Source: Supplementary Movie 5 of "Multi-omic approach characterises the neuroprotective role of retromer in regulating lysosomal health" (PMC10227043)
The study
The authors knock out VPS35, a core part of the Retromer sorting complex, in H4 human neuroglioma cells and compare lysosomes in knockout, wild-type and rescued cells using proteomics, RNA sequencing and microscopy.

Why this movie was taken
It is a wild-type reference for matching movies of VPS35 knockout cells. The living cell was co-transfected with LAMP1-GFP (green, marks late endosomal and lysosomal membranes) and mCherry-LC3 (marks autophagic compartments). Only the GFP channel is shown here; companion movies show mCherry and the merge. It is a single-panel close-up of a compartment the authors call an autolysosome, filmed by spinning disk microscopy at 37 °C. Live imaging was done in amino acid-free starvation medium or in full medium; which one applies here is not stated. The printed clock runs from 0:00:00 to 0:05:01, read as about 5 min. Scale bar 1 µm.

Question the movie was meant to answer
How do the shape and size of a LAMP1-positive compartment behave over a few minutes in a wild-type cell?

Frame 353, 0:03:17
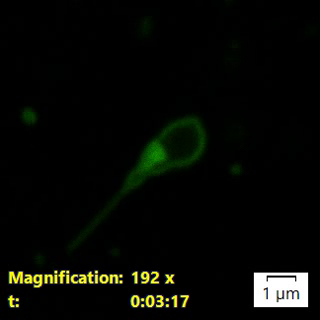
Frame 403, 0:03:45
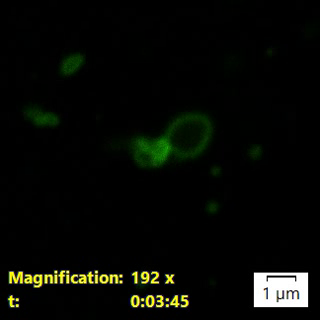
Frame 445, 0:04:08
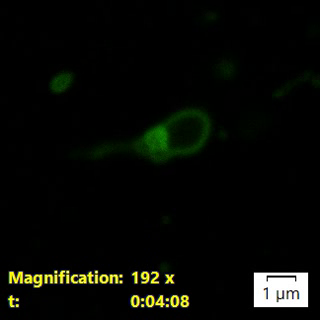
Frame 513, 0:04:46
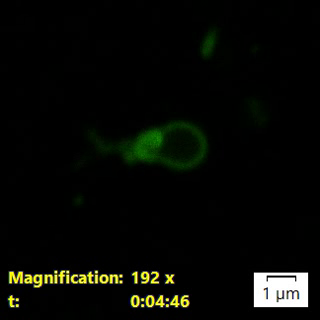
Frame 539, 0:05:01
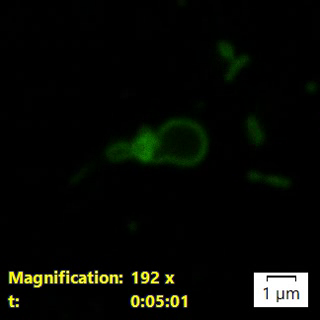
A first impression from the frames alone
Tubule with weak LAMP1 but clear mCherry-LC3: a content-filled tubule unlike classic reformation tubules. Seen: between about 3:27 and 4:46 this tubule is faint and interrupted in LAMP1. According to the notes, the companion mCherry-LC3 channel, not shown here, traces it clearly and continuously, and LC3 also fills much of the other tubules. Established knowledge: autophagic lysosome reformation tubules are classically described as LAMP1-positive but lacking LC3 and lumenal content. Inference: these may be reversible extensions carrying autolysosomal lumen rather than content-free reformation tubules, possibly with LAMP1 partly excluded from some segments. Alternative: the tubule is out of focus and mCherry is simply brighter, or acid-resistant mCherry fragments diffuse into any open tubule.

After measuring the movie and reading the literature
An LC3-rich tubule on one autolysosome
In one living cell, a digestive compartment that mostly sent out thin LAMP1 tubules with little LC3 later grew one tubule with several times more LC3 relative to LAMP1; why is untested, and LC3-positive tubules already appear in the same paper.

The tests that would settle this could not be run: z-stacks, a second membrane marker, a lumenal marker and other cells. The one search for repeats missed the known event. Everything below is one tubule on one autolysosome.

What is seen. For most of the first three and a half minutes the compartment extends long thin LAMP1 tubules with little mCherry-LC3: red over green about 0.15-0.24, not far above small LAMP1 vesicles (0.11). They look like textbook reformation tubules. At about frame 370-380 a different process buds leftward while the older tubule is still present; the first reader merged the two. By frame 402 it stands alone, clear in LC3 and pale in LAMP1. Its ratio is 0.99 (median, frames 394-516), and the merged movie also gives about a 3.4-fold contrast. The ratio falls from about 1.5 to 0.8 and the process retracts into a LAMP1-rimmed bulge containing LC3.

"Weak LAMP1" is mostly appearance. After about frame 430 LAMP1 per length is similar to the old tubule's, but spread over 12 px rather than 7. Only the earliest stage is low in total. The unusual quantity is LC3.

What speaks against a special tubule. At frames 230-276 earlier processes had intermediate ratios, typically 0.3-0.5 and up to 0.68, so composition may be graded. Green is broader than red, which a wide lumen-filled tube does not predict and defocus in green would. The left tubule's ratio is independent of brightness, which argues against focus, but the old tubule's ratio rises with brightness and a neighbouring body's falls. Black-level clipping could shrink the contrast to twofold. Bleed-through and bleaching are poor sole explanations. Geometry alone falls about fourfold short on an estimate from the vacuole, assuming lumenal LC3.

What is known. Supplementary Fig. 10 of the source shows LC3-continuous tubules with beaded LAMP1 in fixed wild-type cells, so the kind is already in the paper, though not discussed. Those tubules keep GFP, so acidic lumenal content is not required. The WHAMM paper describes the LAMP1-positive tubules that the early ones resemble. What remains is a live sequence in which one autolysosome produces LC3-poor and then LC3-rich tubules. My searches found no such comparison, but key older papers could not be opened.

I judge a real LC3 difference somewhat likely. Content-filled extension, and sorting of LC3, are untested inferences.

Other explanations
(a) Channel-specific focus. For: green broad, red narrow; a neighbouring LC3 body has R/G that falls as it brightens (rho -0.29, p 0.002; 4.7 dim, 4.1 bright), and in sparse samples about 8 to 4. Against: the left tubule's ratio does not follow its brightness, and the old tubule does not broaden when dim (6.7 against 7.2 px). Not excluded; about 30%.
(b) A separate LC3-rich tubule lying against the cluster. For: LC3-rich LAMP1-poor bodies nearby. Against: it stays attached for over a minute and retracts into the cluster with a LAMP1 rim. About 25%.
(c) Geometry or filling: stubbier processes hold more lumen. For: intermediate R/G in earlier processes. Against: about 4-fold short on the estimate from a check. Contributory likely; sole cause about 15%.
(d) GFP bleed-through: small LAMP1 vesicles have median R/G 0.11, but their upper quarter is above 0.39, so the ceiling is not clean. Sole cause under 3%.
(e) Black level: 10 counts added to green alone gives 0.52 in the left tubule; added to both channels, 0.99 against 0.49. The contrast may be only 2-fold.
(f) Photobleaching: wrong direction; under 2%.

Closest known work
Nearest: PMC10227043, the source (passages and figures opened), Supplementary Fig. 10. Same: LC3-continuous, LAMP1-patchy tubules from LAMP1-positive autolysosomes in the same cell line. Differs: fixed, another LC3 reporter, no ratio. Left as new: the live time course and, in one organelle, an LC3-rich tubule following LC3-poor ones.
PMC6697732 (WHAMM; passages opened): tubular autolysosomes defined as LAMP1-positive tubules from LAMP1-LC3-positive vesicles. Same assay type; fits the early tubules here. No LC3-rich tubule in the passages read.
PMC12459091 (JIP4/RILPL1; passages opened): tubules from damaged lysosomes. The passages did not settle their LAMP1 or LC3 content; that they are LAMP1-poor is recollection. Differs: membrane damage and LRRK2 expression.
PMC7888711 (SNX4/ATG9A; abstract only): recycling of an autophagy protein from endolysosomes.
PMC2920749 and PMC7673727 could not be opened, so the LC3-free description of classic tubules is established knowledge, not checked here.

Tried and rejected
- First segmentation gave no output; replaced in a check.
- Ridge trace at frames 376-386 mostly missed the nub; unused.
- Scan of wide and knockout movies missed the known event; unused.
- Registration: vacuole centroid difference of about 0.6 and 1.9 px mixes shape with shift; no correction. Profile offsets from frame 394 on were -0.2 to 1.4 px.
- LAMP1 exclusion along the whole tubule: not supported after about frame 430.
- A clean two-class split of tubules: dropped after a check found intermediate ratios at frames 230-276.

